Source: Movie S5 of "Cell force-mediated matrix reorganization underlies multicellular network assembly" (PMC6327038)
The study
The authors seed human umbilical vein endothelial cells on natural gels and on synthetic fibrous matrices, film them, and ask how physical properties of the matrix (stiffness, fibre density, fibre-fiber welds) affect how the cells arrange themselves and what happens to the matrix.

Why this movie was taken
It is the stiff-fibre condition of the stiffness series. The matrix is a suspended mat of non-aligned electrospun dextran methacrylate fibres, coupled to the adhesive peptide RGD and crosslinked with 0.1 mg/ml of the photoinitiator LAP (Young's modulus 16.7 kPa; the soft control is 0.01 mg/ml, 1.5 kPa). Confocal time-lapse of about 12 h; clock at top left in h:min (00:00 to 11:59), 92 frames, so about 8 min apart if evenly spaced. Three panels: left, F-actin in the cells (cyan; the paper uses lifeAct-GFP for live imaging); middle, rhodamine-labelled fibres (magenta); right, merge. Scale bar 100 µm.

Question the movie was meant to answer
On a stiff fibrous matrix, how do the cells' shape and arrangement change over 12 h, and do the fibres change in any way?

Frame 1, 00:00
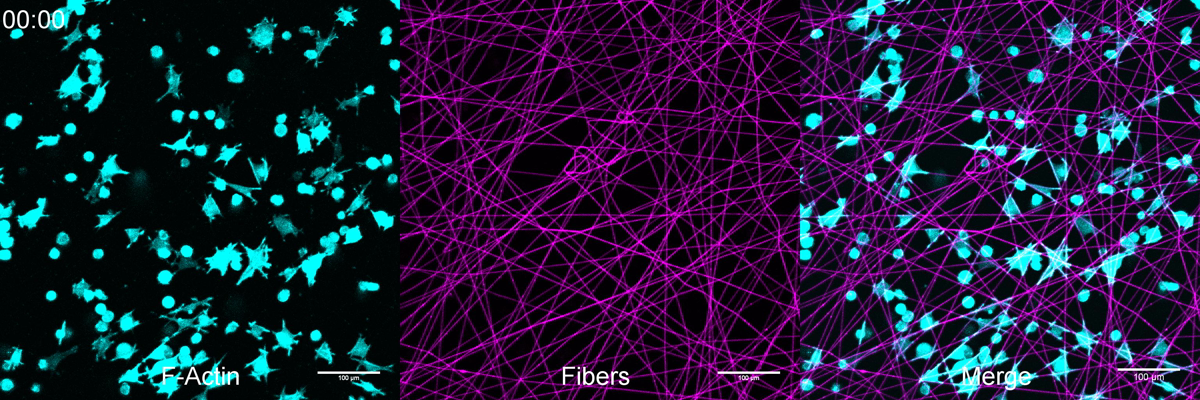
Endothelial cells, which in the body line vessels and can self-assemble into capillary-like networks, have been seeded here on a suspended mesh of dextran fibres. The fibres carry RGD, which integrins bind; integrin clusters link to actin, and myosin pulls on that actin, so each adhesion both anchors the cell and loads the fibre. How far a fibre gives under that load depends on its stiffness. Soft fibres could be drawn in, bringing adhesive ligand and neighbouring cells closer, whereas these heavily crosslinked 16.7 kPa fibres should resist. The experiment asks whether cells can still find one another and organise, and whether they deform the mesh.

At the clock's zero the cells are in early attachment. Many are still compact and round, with lifeAct signal filling the body, so they have probably just settled and made few adhesions. Others have begun to spread into angular, spiky shapes, extending tapered actin-rich protrusions, some of which seem to follow fibres in the merge. Most cells are single or in small clumps, probably from chance landing, and no continuous network exists. The fibres run straight in all directions with open pores and no obvious gathering around cells, giving a baseline for later deformation.

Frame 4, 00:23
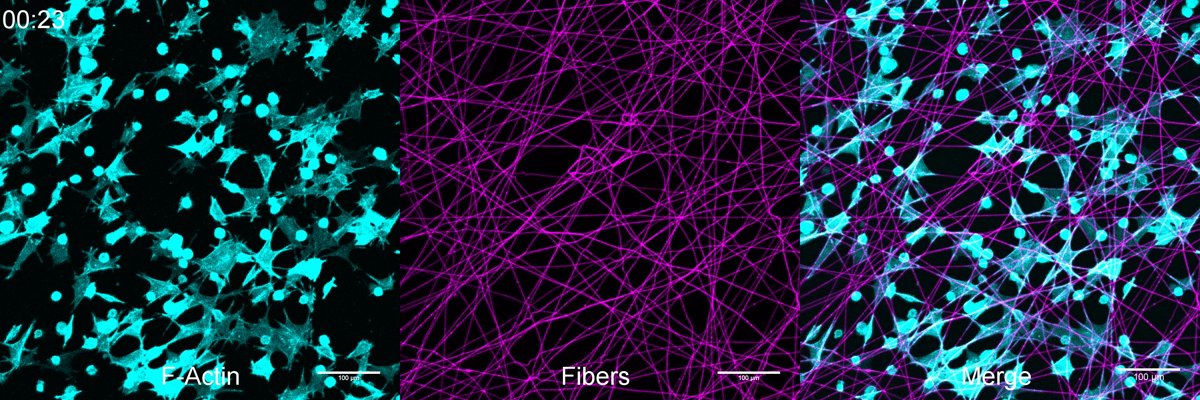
The attached cells are now spreading fast: within 23 minutes many compact or spiky bodies have become broad, many-pointed cells, and the covered share of the field rises from about a quarter to nearly half. Actin polymerisation probably pushes protrusions along fibres, where new integrin-RGD adhesions hold them. Thin sheets of cytoplasm then fill between these arms, with concave edges that suggest actomyosin tension between fixed anchor points. The lifeAct signal is dimmer in the flattest cells, most simply because they have thinned, while linear actin bundles stand out along their edges and arms.

Spreading also brings neighbours together, so patches of touching cells now link across the denser lower and right-hand areas; whether junctions have formed cannot be seen. Round cells remain, and new ones appear in previously empty places, so cells are probably still settling from the medium.

The mesh keeps its layout but already responds. The small fibre loop near the centre is pulled out of shape and straight segments bow around several pores, as expected if the first adhesions load slack fibres between their crossings. The bowing is small, typically under 2 µm and about 5 µm in the most displaced tenth of places, and fibres are not gathering around cells. These first contacts therefore seem to come from spreading and continued arrival rather than matrix recruitment.

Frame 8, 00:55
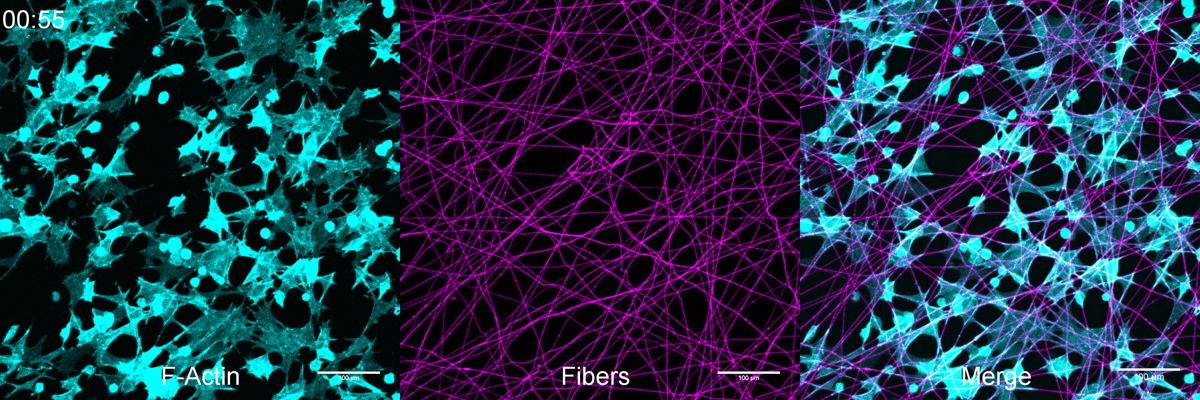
The endothelial cells are joining from scattered patches into one connected but open layer, mainly by spreading in place. By 00:55 almost all the cell signal forms a single linked patch, although it covers only a little over half of the field. Round cells are now fewer: in the right-hand half, a cluster of them flattened into spiky, spread cells within about 16 minutes, fast enough to suggest that adhesion to RGD quickly triggers actin-driven protrusion. Others are still round, and one has become lobed rather than flat, perhaps blebbing before it spreads or failing to attach.

As neighbouring cells meet, their arms and thin sheets enclose rounded gaps. Several gaps keep their smooth, concave borders while the cells around them keep changing, which fits contractile edges held between fibre-bound anchors. Contact is clear, but lifeAct cannot show whether cadherin junctions have formed. The left side remains more open, probably because fewer cells landed there.

Traction now bends more of the mesh. The central loop deforms further, segments curve around pores, and roughly one tracked place in eight lies more than 5 µm from its starting position. The main fibre paths still persist and fibres are not drawn into bundles, so cells strain the stiff mesh locally without gathering it.

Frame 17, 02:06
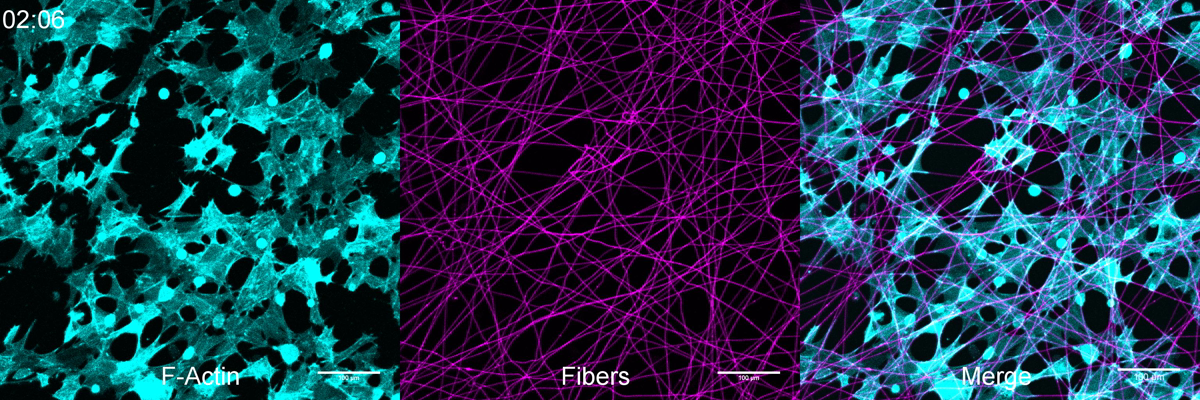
The endothelial cells are now consolidating: spreading continues around the denser patches, while some cells that had already spread let go again. Below the large central opening, a cluster of round cells flattens by about 01:34 and joins its neighbours in a broader, perforated band. A round cell that appears beside the central clump at 01:19 becomes spiky by 01:50, so late attachment still adds cells.

The opening itself does not close. A tapered cell bridging the clump and the band below rounds up between 01:42 and 01:50, leaving a thin strand, and neighbouring gaps merge. Its adhesions probably gave way under its own contractility, although mitotic rounding is possible. Sparse fibres there may offer too few anchors for a sheet. Toward the upper right, another cell that was broad and spiky at 00:55 draws in over the same period and is a compact oval by 01:42. Another round cell sits unspread near the top of the opening, and a speckled, fragmented one beside it may be dying.

The bowing of fibres has largely run its course: the main paths and pores persist with only small further shifts, so the band is growing through cell spreading and contact, without visible gathering of the matrix.

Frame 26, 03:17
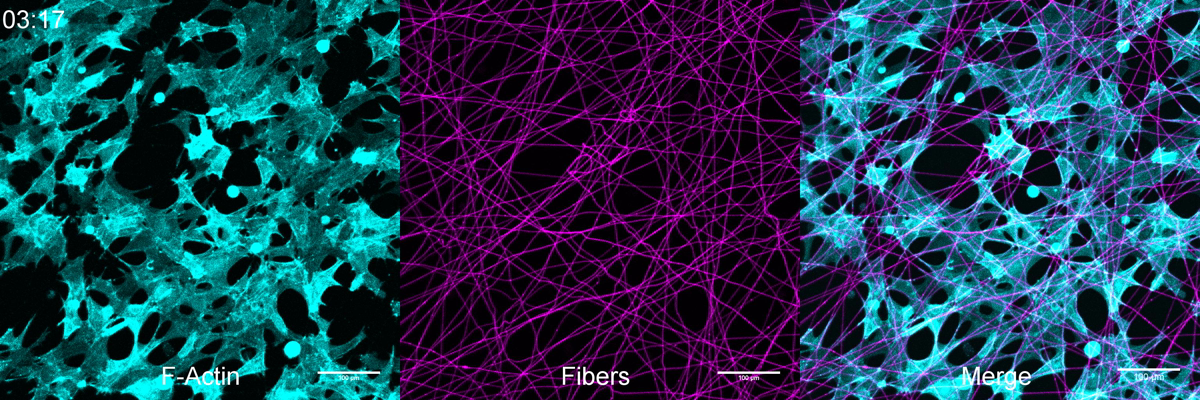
The endothelial cells are maturing from a patchwork into a flatter, more continuous perforated layer that covers about two thirds of the field or slightly more, with late spreading still adding coverage. Near the right edge, a cell that is round at 02:22 becomes lobed, then spiky by about 02:46, so lobing can precede spreading, although its body stays compact and actin-dense. Flat cells show more parallel actin bundles, probably stress fibres strengthened by resistance from the stiff mesh.

The link below the central clump is being rebuilt. The old thin strand is lost between 02:38 and 02:54, while a cell from the lower band extends upward until it reaches, or nearly reaches, the clump, partly dividing the large opening. Remaining large gaps coincide with fibre pores, including the oval one at lower right, supporting the idea that sparse anchors limit coverage.

The former bridge cell that rounded by 01:50 is still a smooth ball beside the clump, and the upper-right cell that drew in is now round too. Almost an hour and a half without a division makes simple loss of adhesion more likely than mitosis for the bridge cell.

The fibre paths and small central loop largely persist, so cells are changing their own contacts rather than gathering matrix.

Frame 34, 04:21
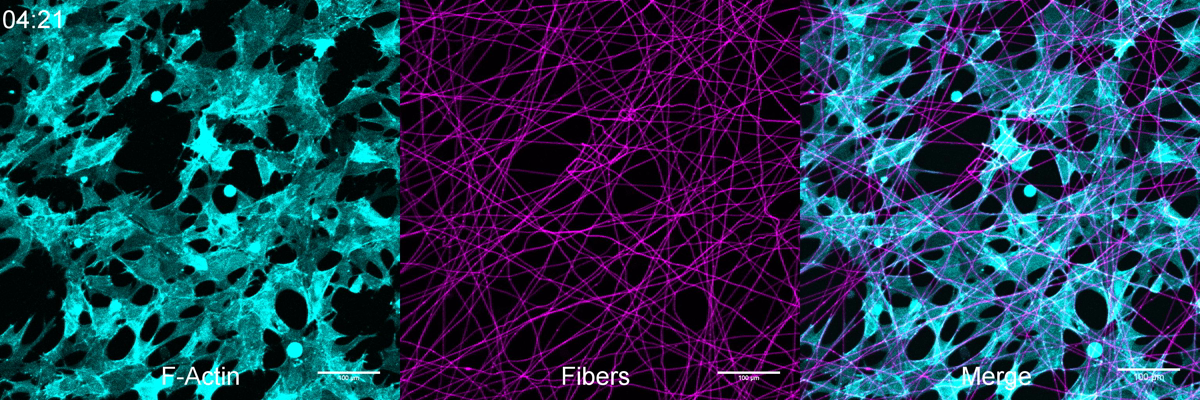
The endothelial layer is now mostly remodelling its own contacts, with little gain in coverage. The cell that had extended up from the lower band shifts its bright body toward the central clump and by 04:21 lies against it. Thin cytoplasm still connects this region to the band below, so the link persists, though narrowly. To the left of the main opening, a compact spiky cell lengthens and merges visually with its neighbour in a broad patch of parallel actin bundles, probably under tension.

The opening stays open and widens in places as thin sheets along its left and right borders withdraw. Comb-like spikes now line its lower edge; these could be retraction fibres left at old adhesions or protrusions probing fibres.

The upper-right cell, which had been spread before it rounded, stays round until 04:05, bulges into two unequal lobes at 04:13 and is spiky by 04:21. The lobes become one body again, so this looks like blebbing followed by re-attachment rather than division: a cell that lets go can grip the mesh again hours later.

The main fibre paths persist with slight local bending, so these rearrangements still occur without visible gathering of the mesh.

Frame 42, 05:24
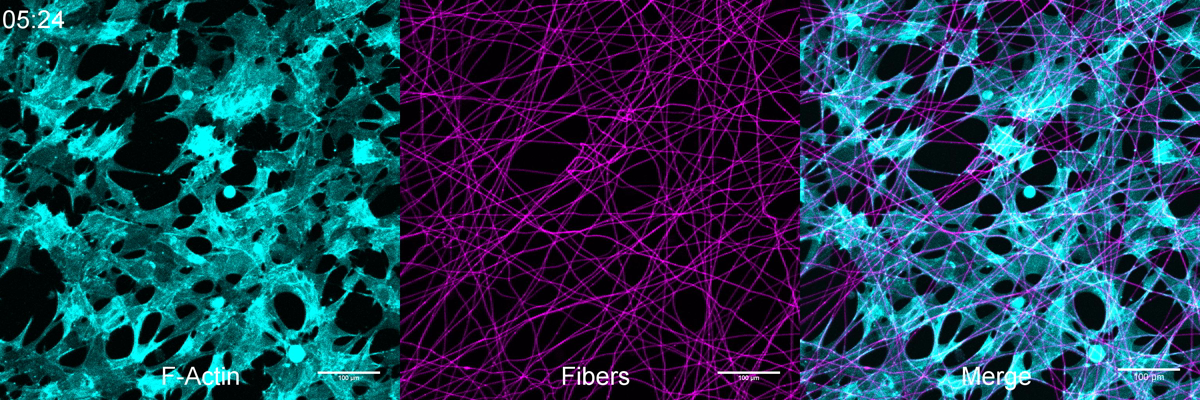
The endothelial cells are trading contacts while coverage creeps up again, by about four percentage points, as some cells spread and others pull in. Across the large central opening, a cell on the left border sends out a long, thin process that almost reaches the clump's side by 05:24, the start of a bridge. The cell that had moved up against the clump has merged into it, and the clump's margin becomes spikier.

A compact cell beside the lower-right pore flattens between 04:44 and 05:00 and sends arms along the gap's upper border. Meanwhile a triangular cell above it, near the right edge, shortens into a blunt, actin-dense body, probably contracting with some adhesions released. Dense parallel bundles now fill the patch above the clump, consistent with tension against fixed anchors.

Three long-round cells behave differently. The former bridge cell beside the clump stays round. The one at the top of the opening moves to the upper edge by 04:44, stays docked on the sheet and dims, so it is probably joining the layer. The one below the lower-right pore becomes oval, then irregular, without splitting.

The oval pore, main fibre paths and central loop persist, so cells pull hard enough to reshape themselves without visibly gathering the stiff mesh.

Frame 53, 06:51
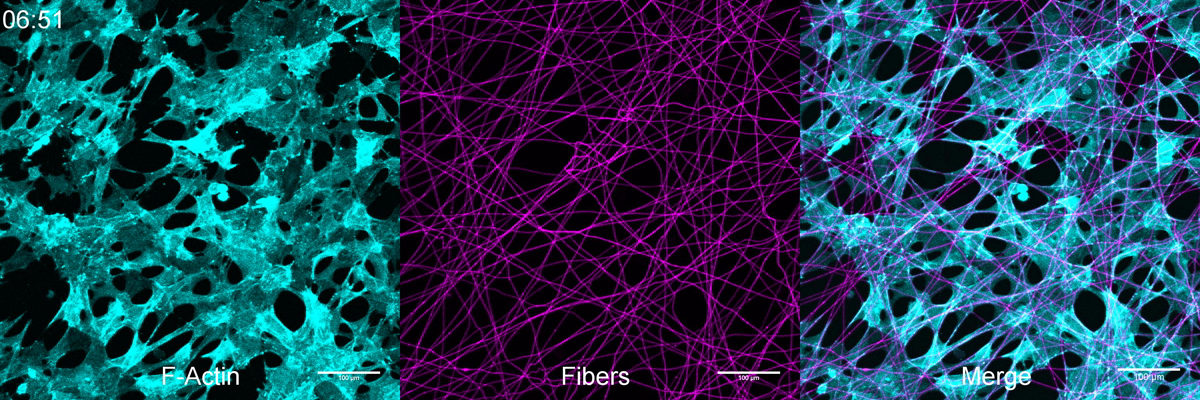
The endothelial cells are bridging the large central opening, and one cell probably divides. The thin process from the left border meets an elongated cell leaning out from beside the clump by about 06:19, while from about 06:00 the clump itself sends a stiff, actin-rich process toward the opposite border and a cell from the lower band extends upward. By 06:35 these contacts split the opening into smaller gaps. The remaining oval gap lies over a large fibre pore, supporting the idea that cells cross where fibres offer anchors and then hold smooth, contractile edges between them.

Left of the opening, a flat cell draws in by 05:40, is a round disc by 05:55, becomes two small bodies by 06:19, and these flatten by 06:51. That sequence fits mitosis and respreading, though lifeAct shows no chromosomes. The gap left by rounding only partly refills. Nearby, a tapered cell shortens into a dense body.

The former bridge cell beside the clump, round since 01:50, turns oval at 06:27 and then lobed, the same blebbing look that preceded re-attachment in the upper-right cell.

The fibre paths and pores persist, so bridging proceeds without visible matrix gathering.

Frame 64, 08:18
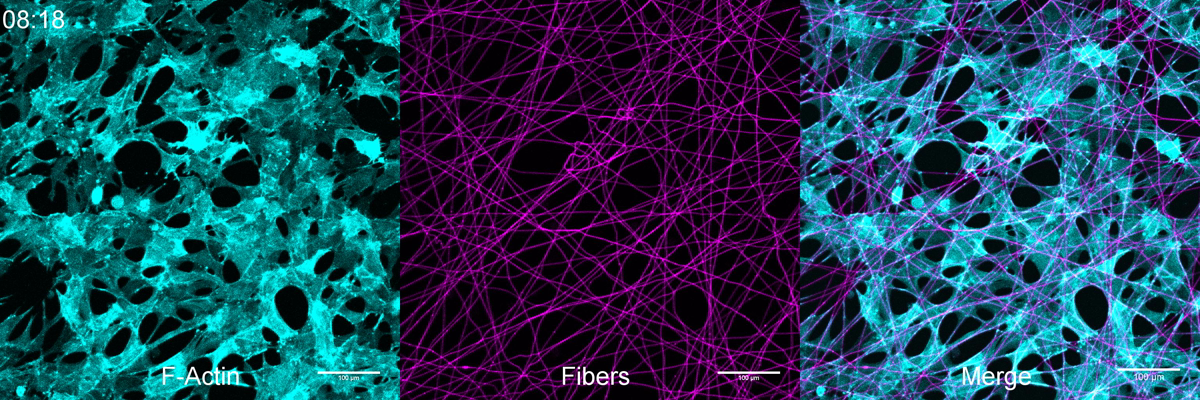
The endothelial cells are closing parts of the sheet while others reopen, and coverage still edges up. In the opening beside the central clump, thin cytoplasm gradually narrows the ragged upper part. The smooth oval gap below it first becomes rounder, as expected of actin tension around borders held on fibres; then, between about 07:54 and 08:10, the thin strand along its lower side breaks into beaded remnants and the gap opens downward. The former bridge cell elongates against the border by 07:07 and loses its bright body by 07:38, so after more than four hours round it probably spread back into the layer. Below, a compact tailed cell spreads abruptly between 07:46 and 08:02.

Toward the upper right, slender cell bridges thin and break, and their small gaps merge by 07:38, then widen.

Next to the broken strand, a flat cell becomes a smooth disc by 08:02, resembling the earlier probable division, and its withdrawal may have helped the strand fail. Beside it a spindle-shaped cell shortens into a dense oval, which could be mitosis or loss of tension when contacts give way. A third, ring-like actin structure has been there since about 07:07 and looks like a ruffle on a flat cell.

The central loop and main fibre paths persist, so the stiff mesh supports this turnover without visible gathering.

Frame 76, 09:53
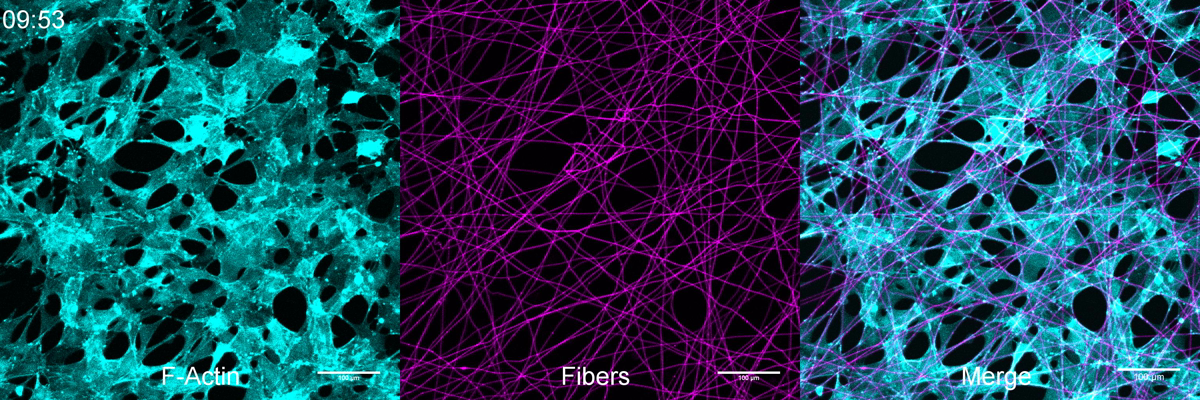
The endothelial layer now repairs itself about as fast as it opens, while two cells probably divide within it. The smooth disc seen beside the large gap at 08:18 becomes two small bodies by 08:34, which flatten by about 08:49. Rounding for roughly half an hour, then an even split and quick respreading, fits mitosis. Farther right in the dense region, a flat cell contracts into a dense wedge by 08:34, is two bodies with a cleft between them at 08:42, and both are flat again by 08:49; division is likely there too. By contrast the dense oval beside the disc lengthens again without splitting, so it had probably just contracted.

The smooth gap beside the clump is re-divided: a thin strand respans it at about 09:00, where the earlier one broke, and the part above becomes a flat oval that closely matches the elongated fibre pore beneath. The strand and the tensioned upper edge probably settle along fibres bordering the pore. Near the lower-right pore, cells withdraw and enlarge a gap by 09:05, then a thin process divides it by 09:37.

The main fibre paths and pores hold, so the stiff mesh seems to set where gaps persist while the cells reseal others.

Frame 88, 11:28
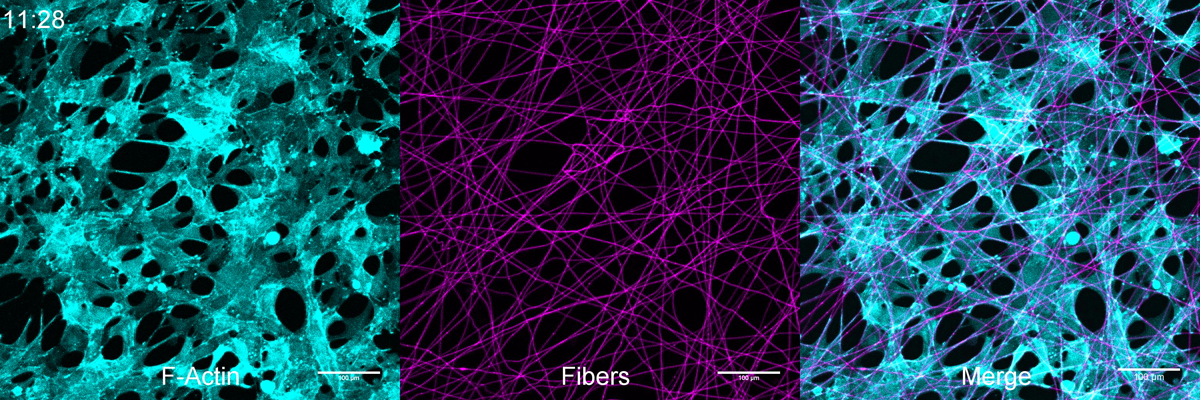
The endothelial layer is still opening and resealing on a mesh that does not rearrange. Toward the upper right, the compact cell left at 09:53 branches by 10:09, stretches into a thin bridge by 10:24 and then flattens, showing that a contracted cell can spread again. Just below it, neighbouring gaps merge by 10:24 and widen, then thin cytoplasm grows back and leaves two smooth oval gaps by 11:12. Probably some adhesions or cell contacts gave way, and cells re-extended along fibres still in place. The thin strand below the large gap shows the same cycle faster: it breaks at 10:16 and spans the gap again one frame later, along the same line.

In the dense region, a cell becomes round between 10:24 and 10:40 and stays round through 11:28. It brightens out of the layer in place, so it has pulled in rather than settled on top. Mitosis is plausible, but it has already stayed round longer than the cells that split at 06:19 and 08:34, so loss of adhesion is at least as likely. The central clump grows more actin-dense and spiky, suggesting sustained contraction or cells piling up.

The large gap beside the clump and the lower-right gap still sit over fibre pores. The main fibres and central loop hold, so this tension reshapes cells without visibly gathering the stiff matrix.

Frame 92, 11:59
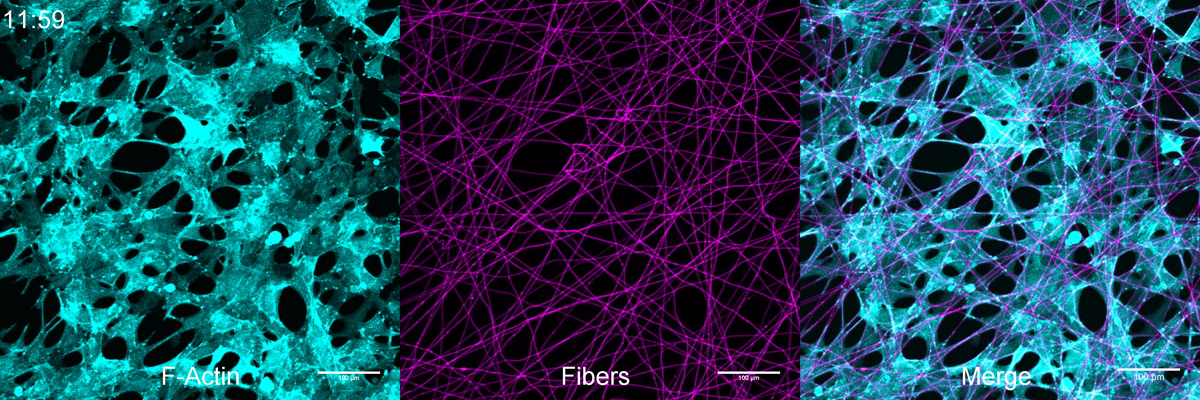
The endothelial layer ends the movie in a dynamic steady state: its perforated form holds while individual cells still change. In the dense region, the cell that had been round since about 10:40 stays one ball about 20 µm across and carries a small side lobe that comes and goes from about 11:28. It never pinches into two similar halves, and by 11:59 it has been round for over an hour, about twice as long as the cells that split earlier. A bleb on a cell losing adhesion now fits better than cytokinesis; in other cells, partial loss of adhesion is known to cause rounding that resembles mitotic rounding [PMC10165398]. Beside it, a flat cell pulls in to a dense, elongated body by 11:51.

Elsewhere changes are small. Above and to the left of the large gap, a cell margin draws back and leaves a thin strand across the enlarging hole. The large gap itself, its taut actin-rich borders and the strand below it barely move, as expected if tension is balanced by fibre anchors.

The main fibres, pores and central loop still match the early layout, and part of the early bowing has relaxed. Over 12 h the cells have gone from scattered and round to a spread, connected layer over about four fifths of the field, with holes, through spreading, contact and local turnover, without visibly gathering the stiff mesh.

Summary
Endothelial cells grip RGD on the fibres, probably through integrins, extend actin-rich protrusions and pull with actomyosin; stiff, crosslinked fibres give only a little, so tension mainly reshapes the cells. At 00:00 most cells are round or spiky and isolated, over about a quarter of the field. By 00:23 many have spread and straight fibres already bow slightly. By 00:55 nearly all cells are linked, over a little more than half of the field. Coverage reaches about two thirds or slightly more by 03:17 and then rises slowly to about four fifths by 11:59, while parallel actin bundles, probably stress fibres, become prominent and contacts keep turning over. Bridges split the large central opening by 06:35; one thin strand breaks around 08:00, respans the gap by about 09:00, and breaks and reforms at 10:16. Some cells round up and split (06:19, 08:34, probably 08:42); others round up for hours and spread again. The final layer is connected but holed, with smooth, concave gap edges, as expected if contractile borders hang between fibre anchors. Junctions, nuclei and forces were not labelled, so adhesion strength, division and tension are inferred.

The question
On this stiff matrix, cells change from round and scattered (00:00) to spread and touching (00:55 to 02:06), then remain a slowly filling, perforated layer whose contacts remodel (05:24 to 11:59). They do not resolve into separate cords or compact clusters, although one actin-dense clump persists. The fibres keep their layout and are not gathered, but they do respond: most bowing happens in the first hour (typically about 2 µm, with about one tracked place in eight beyond 5 µm), the central loop distorts, and a lower-right pore becomes rounder and stays so. Part of the bowing relaxes by 11:59, as expected of elastic fibres. In the study's soft-fibre movies the contrast is strong: within 20 minutes tracked places move about 13 µm and many can no longer be matched, fibres collect into bundles, and cells settle as a network of cords over just under half of the field. The descriptive question is answered clearly. The comparison supports a role for stiffness, although these are single movies, and the soft mesh also looked sparser at its start.

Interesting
Cell gaps become confined to fibre pores. Within large gaps, the share of the area occupied by fibres falls from about 17% at 03:17 to 5% at 11:59, against 34 to 37% under cells. Cells thus seem to cover almost everything that offers fibres, and mesh openings set where holes remain; cell tension also rounds at least one pore. The overlap is quite certain, its cause less so. Vary fibre density, and track fibres while inhibiting myosin with blebbistatin.

Rounding in the layer seems to have two fates. Cells that round for about half an hour split evenly and flatten (06:19, 08:34), probably dividing; a contracted cell at 08:42 also splits. A former bridge cell stays round from 01:50 to about 06:27, then blebs and respreads by 07:38, and an upper-right cell does the same by 04:21, probably after losing adhesion. A ball present from 10:40 has not split by 11:59. Moderate confidence; test with a histone reporter and paxillin imaging.

The strand beside the large gap breaks and reforms along the same line (about 08:00 to 09:00, and 10:16). An intact fibre may serve as a lasting track, letting the layer repair itself without moving the mesh. Fairly confident in the event, less in the mechanism; cut a single fibre with a laser and see whether the strand returns.

